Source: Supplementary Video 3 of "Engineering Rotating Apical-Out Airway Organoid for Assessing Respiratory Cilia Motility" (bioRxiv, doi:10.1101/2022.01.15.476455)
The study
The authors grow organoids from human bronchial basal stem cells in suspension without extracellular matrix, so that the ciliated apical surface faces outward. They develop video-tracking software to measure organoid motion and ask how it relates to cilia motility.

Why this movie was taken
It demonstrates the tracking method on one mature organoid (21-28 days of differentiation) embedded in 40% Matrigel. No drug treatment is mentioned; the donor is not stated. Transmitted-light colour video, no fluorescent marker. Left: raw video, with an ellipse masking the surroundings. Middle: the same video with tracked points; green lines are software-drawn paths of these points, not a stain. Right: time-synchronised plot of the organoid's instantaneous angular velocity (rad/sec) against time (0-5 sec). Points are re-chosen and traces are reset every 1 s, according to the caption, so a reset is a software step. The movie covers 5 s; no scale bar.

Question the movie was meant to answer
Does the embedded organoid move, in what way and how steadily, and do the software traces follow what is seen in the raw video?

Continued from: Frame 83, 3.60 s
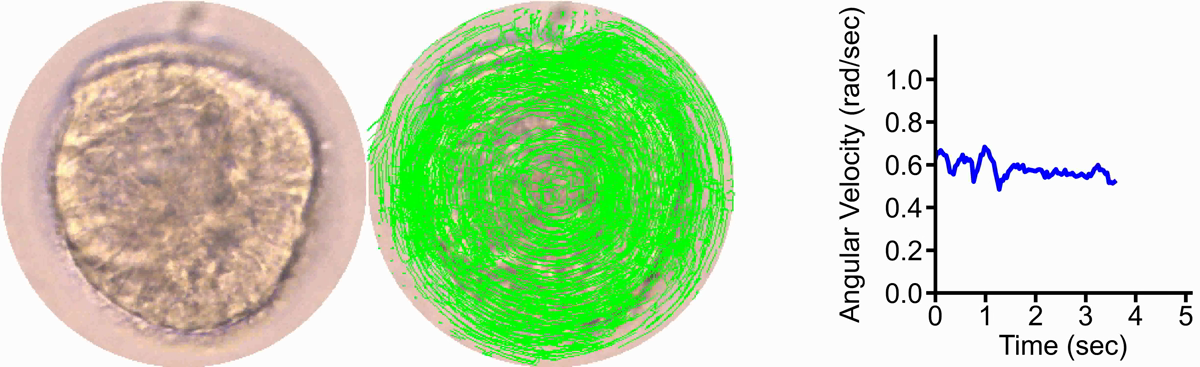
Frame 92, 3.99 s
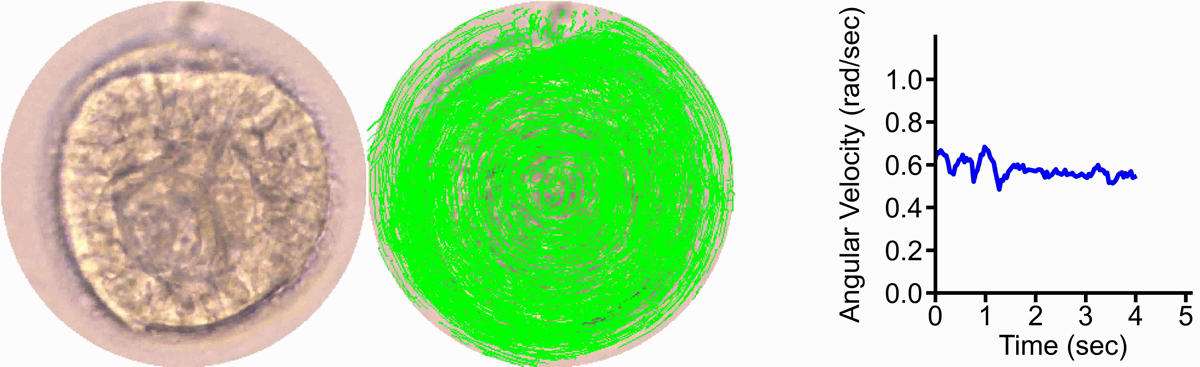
The organoid keeps turning counterclockwise through the last part of a fourth cycle, so the net torque, probably ciliary, shows no visible decline. The corner of its rim travels from the upper left, down the left side, toward the bottom, about 110°. It ends some 20° behind its 2.98 s pose and nearly 50° behind that at 0.96 s, because each turn takes slightly over a second. The tissue advances by about 7, 14 or 21° per displayed frame and never rebounds, as constant turning with uneven video timing would produce.

The interior structure sharpens late in this interval. The dark-centred inclusion reappears beside the same elongated cells, so these cells keep their neighbours while the epithelium rotates. Branching dark lines between the interior structure and the outer columnar cells are also crisp, probably cell boundaries or clefts near the basal side. Their return to focus fits the stable tilted axis.

Plotted velocity recovers from about 0.52 to 0.55 rad/s, so the last dip was transient. It predicts only about 12° of turning, again tenfold too little.

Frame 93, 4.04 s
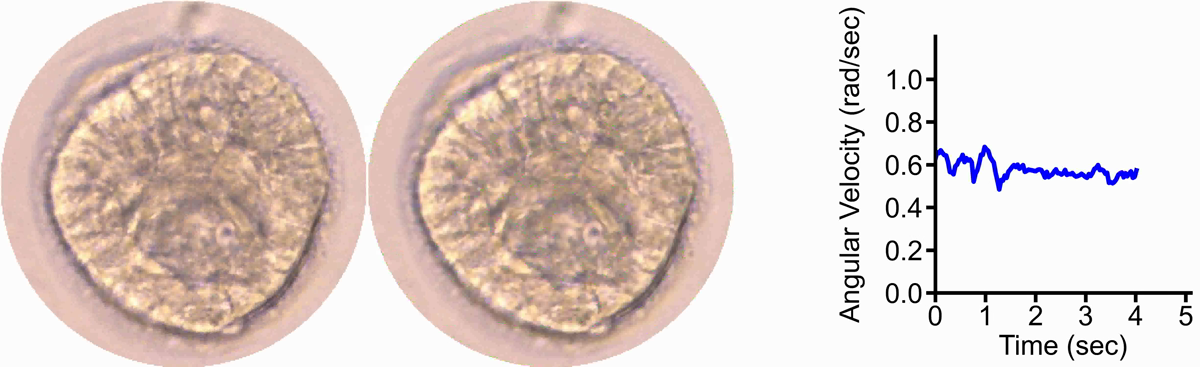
The organoid keeps turning counterclockwise, so its net torque, probably ciliary, still holds its direction and approximate strength. The rim's corner swings past the bottom by roughly 40°, and the interior structure moves from lower left to below centre, with the dark-centred inclusion and pale curved bar sharp again at its border. The pose now resembles that of 0.96 s and lies nearly 50° behind that of 1.01 s, the lag expected after three turns of slightly over a second each. These cells keep their arrangement from turn to turn, as expected of a junction-bound epithelium rotating about a stable tilted axis.

The lower-right rim has a smooth, dark edge with no resolvable fringe, whereas fine material lines the top. This again suggests patchy cilia or mucus; net torque does not require uniform ciliation, only forces that fail to cancel.

Traces clear at the scheduled reset. Plotted velocity rises only from about 0.55 to 0.58 rad/s, so the large step in the tissue, the same as at every earlier reset, again probably reflects a display skip, not a burst of beating.

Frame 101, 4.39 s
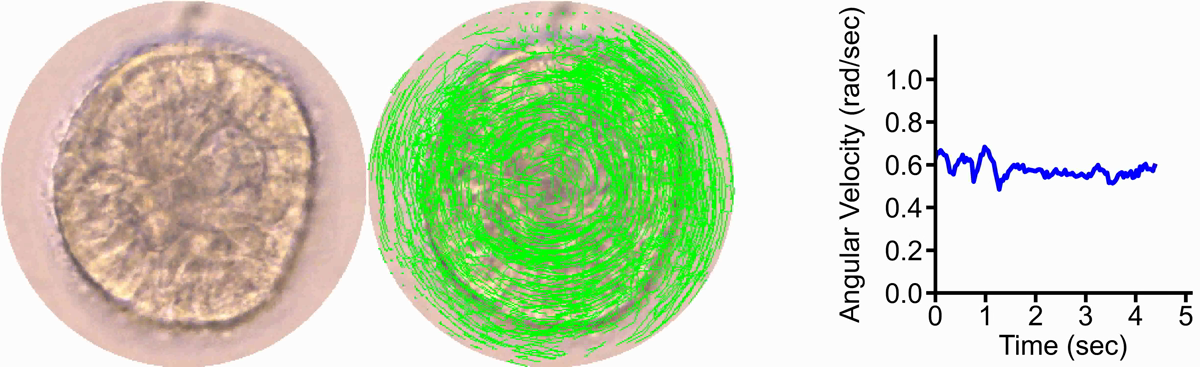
The organoid keeps turning counterclockwise as one body, about 110°, without rebound, so its net torque, probably ciliary, persists into a fifth turn. The rim's corner climbs from the bottom to the upper right, and the interior structure swings from below the centre to the upper right and blurs, as the stable tilted axis predicts.

The corner has not reached the top, as it had at 1.36 and 2.37 s, and the blurred second outline that accompanies it has not yet returned. This lag has built up by some 10-20° on every turn since the start, because each turn takes slightly over a second. The tissue covers as much angle as in the same part of earlier cycles, so the lag is not a sign of rising drag or weakening cilia.

Plotted velocity rises from about 0.57 to 0.60 rad/s and predicts only about 12° of turning. Some traces inside the tissue run in short straight segments that cross the circular paths, probably points jumping between similar-looking cells.

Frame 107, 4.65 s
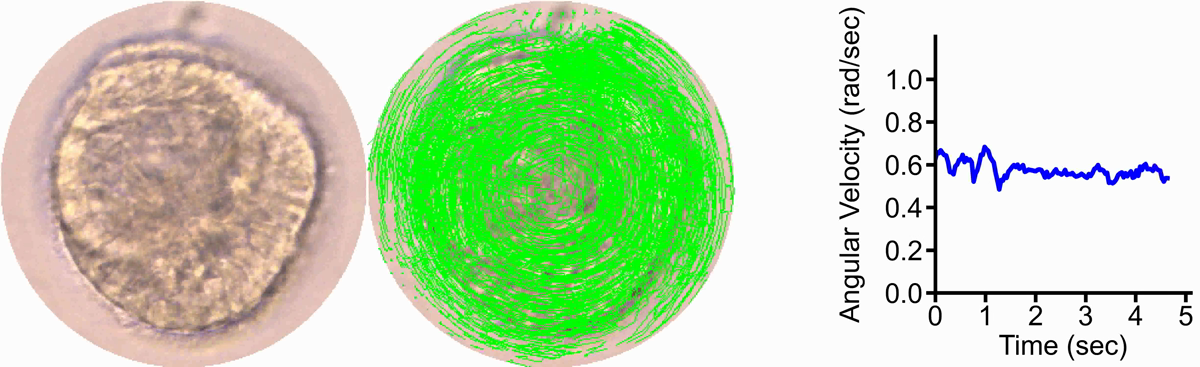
The organoid keeps turning counterclockwise as one body, roughly 80° here, so the net torque, probably ciliary, continues through a fifth turn. The corner of its rim passes from the upper right over the top to the upper left, and the blurred second outline returns with it along the rim. This turn is close to what about 6 rad/s predicts, so the drive is neither fading nor gaining.

The short dark bar sharpens while upright, then blurs as it tips over. The dark notch between columnar cells travels down the left rim and keeps its form. Both recur from earlier cycles, supporting a stable tilted axis and firm cell-cell junctions.

Plotted velocity falls from about 0.60 to 0.53 rad/s. The tissue does not pause: it advances in steps of about 7 to 20°, the same small multiples as before, without rebound. The plot predicts only about 8°.

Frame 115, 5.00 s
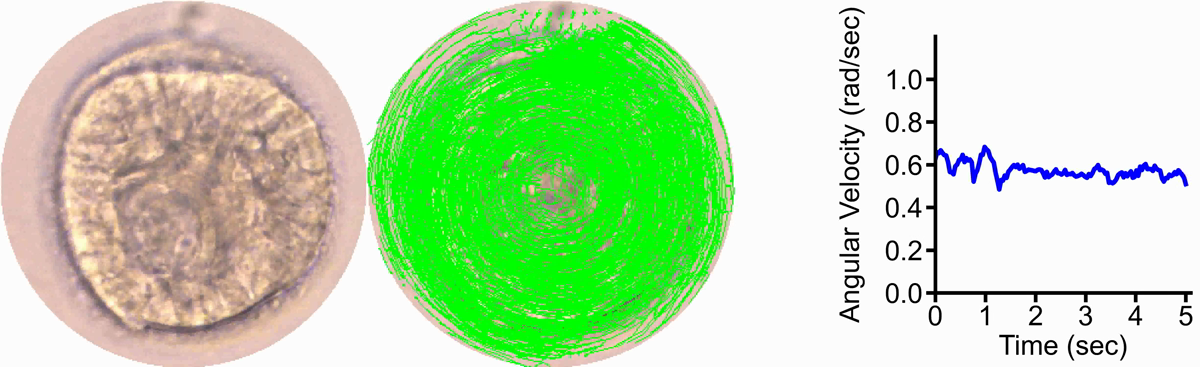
The organoid turns a further 110-120° counterclockwise and ends close to its 3.99 s pose, so its net torque, probably ciliary, lasts to the end of the movie. The rim's corner travels from the upper left to the lower left, in steps that are uneven but always forward.

The interior structure sharpens as it swings to the lower left, and the dark-centred inclusion returns beside its elongated neighbours, again fitting a tilted axis and firm junctions. Whole turns, each about 1.05 s long, bring the same cells back into the same focus as faithfully after four turns as after one, so the axis has hardly wandered.

Plotted velocity recovers to about 0.57, then falls to about 0.51 rad/s. This predicts only about 11°, and the tissue does not stall, so it is weak evidence for failing cilia. Over 5 s the organoid makes about 4.7 turns in place. The circular traces capture the direction and centre of that rotation, although mistracking in the gel and the tenfold scale mismatch remain unexplained.

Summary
The airway epithelium, apical surface outward, rotates in place as one nearly rigid body: rim and interior turn by the same angle. Tall columnar cells line its rim around a rounded interior structure. Cilia are the likely motor: they would push on fluid or mucus outside, and because viscous drag dominates, steady turning needs a net torque that is never lost. Individual cilia and their beating are not resolved here. In the study's companion movies, an organoid with a CCDC39 mutation and one treated with 1 mM of the dynein inhibitor EHNA do not turn at all, which supports this motor.

By 0.31 s the organoid is turning counterclockwise, and it completes about one full turn between 0.31 and 1.36 s. Each turn takes about 1.05 s, so poses seen at one-second intervals slip steadily behind; about 4.7 turns are made by 5.00 s without reversal or rebound. Interior cells return to the same focus as well after four turns as after one, suggesting a stable, slightly tilted axis, and they keep their neighbours, as firm junctions would ensure. Plotted velocity fluctuates between 0.48 and 0.69 rad/s until about 1.4 s, then stays near 0.51-0.60.

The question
The movie answers this largely. The organoid clearly moves: raw frames from 0.00 to 5.00 s show sustained counterclockwise rotation in place. It is steady. Frame-to-frame steps cluster at multiples of about 7°, with a 40° step at every reset, as expected if recorded frames were skipped in the display; the turn per recorded frame then stays within a few per cent. The plot's larger dips and peaks match no change in the tissue and are probably tracking noise. Traces follow the tissue's circular paths well in direction and centre (0.31, 1.36, 3.38 s); their overlap hides how far each point was followed. They are less reliable at the rim and in the gel, where some are jagged or extend past tissue (1.97, 2.37 s). The tissue turns at about 6 rad/s in movie time, whereas the plot averages about 0.57, so its absolute values are not verified. The rotating organoids in the companion movies also turn some seven to ten times faster than plotted, so a systematic scaling or playback difference is likelier than mistracking.

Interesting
The organoid turns freely although a speck in the gel stays still, so the shear probably lies in a thin fluid or mucus layer at the ciliated surface. No wall of such a pocket is seen: the pale second outline at the upper left follows the rim and is probably out-of-focus tissue. In nasal spheroids, the healthy ones that spin about their own axis are usually surrounded by mucus (PMC5364668). Confidence is moderate for slip, low for its medium. Fluorescent beads in the gel and dextran or mucin labelling would test it.

The beaded fringe travels with the surface and seems patchy, leaving smooth stretches of rim. Uneven ciliation could help leave a net torque, but aligned beating could too, and the fringe may be mucus or fade with focus. Confidence is low. Acetylated-tubulin and mucin staining, basal-body orientation mapping and high-speed imaging of the same organoid would separate these.

Direction and axis persist across nearly five turns, suggesting a lasting polarity of ciliary beating; body shape or the surrounding gel could also hold the axis. Confidence is high for persistence over 5 s, low for its cause. Following organoids for hours, re-embedding them in new orientations, and reversibly blocking dynein would test whether the axis belongs to the tissue and needs cilia.

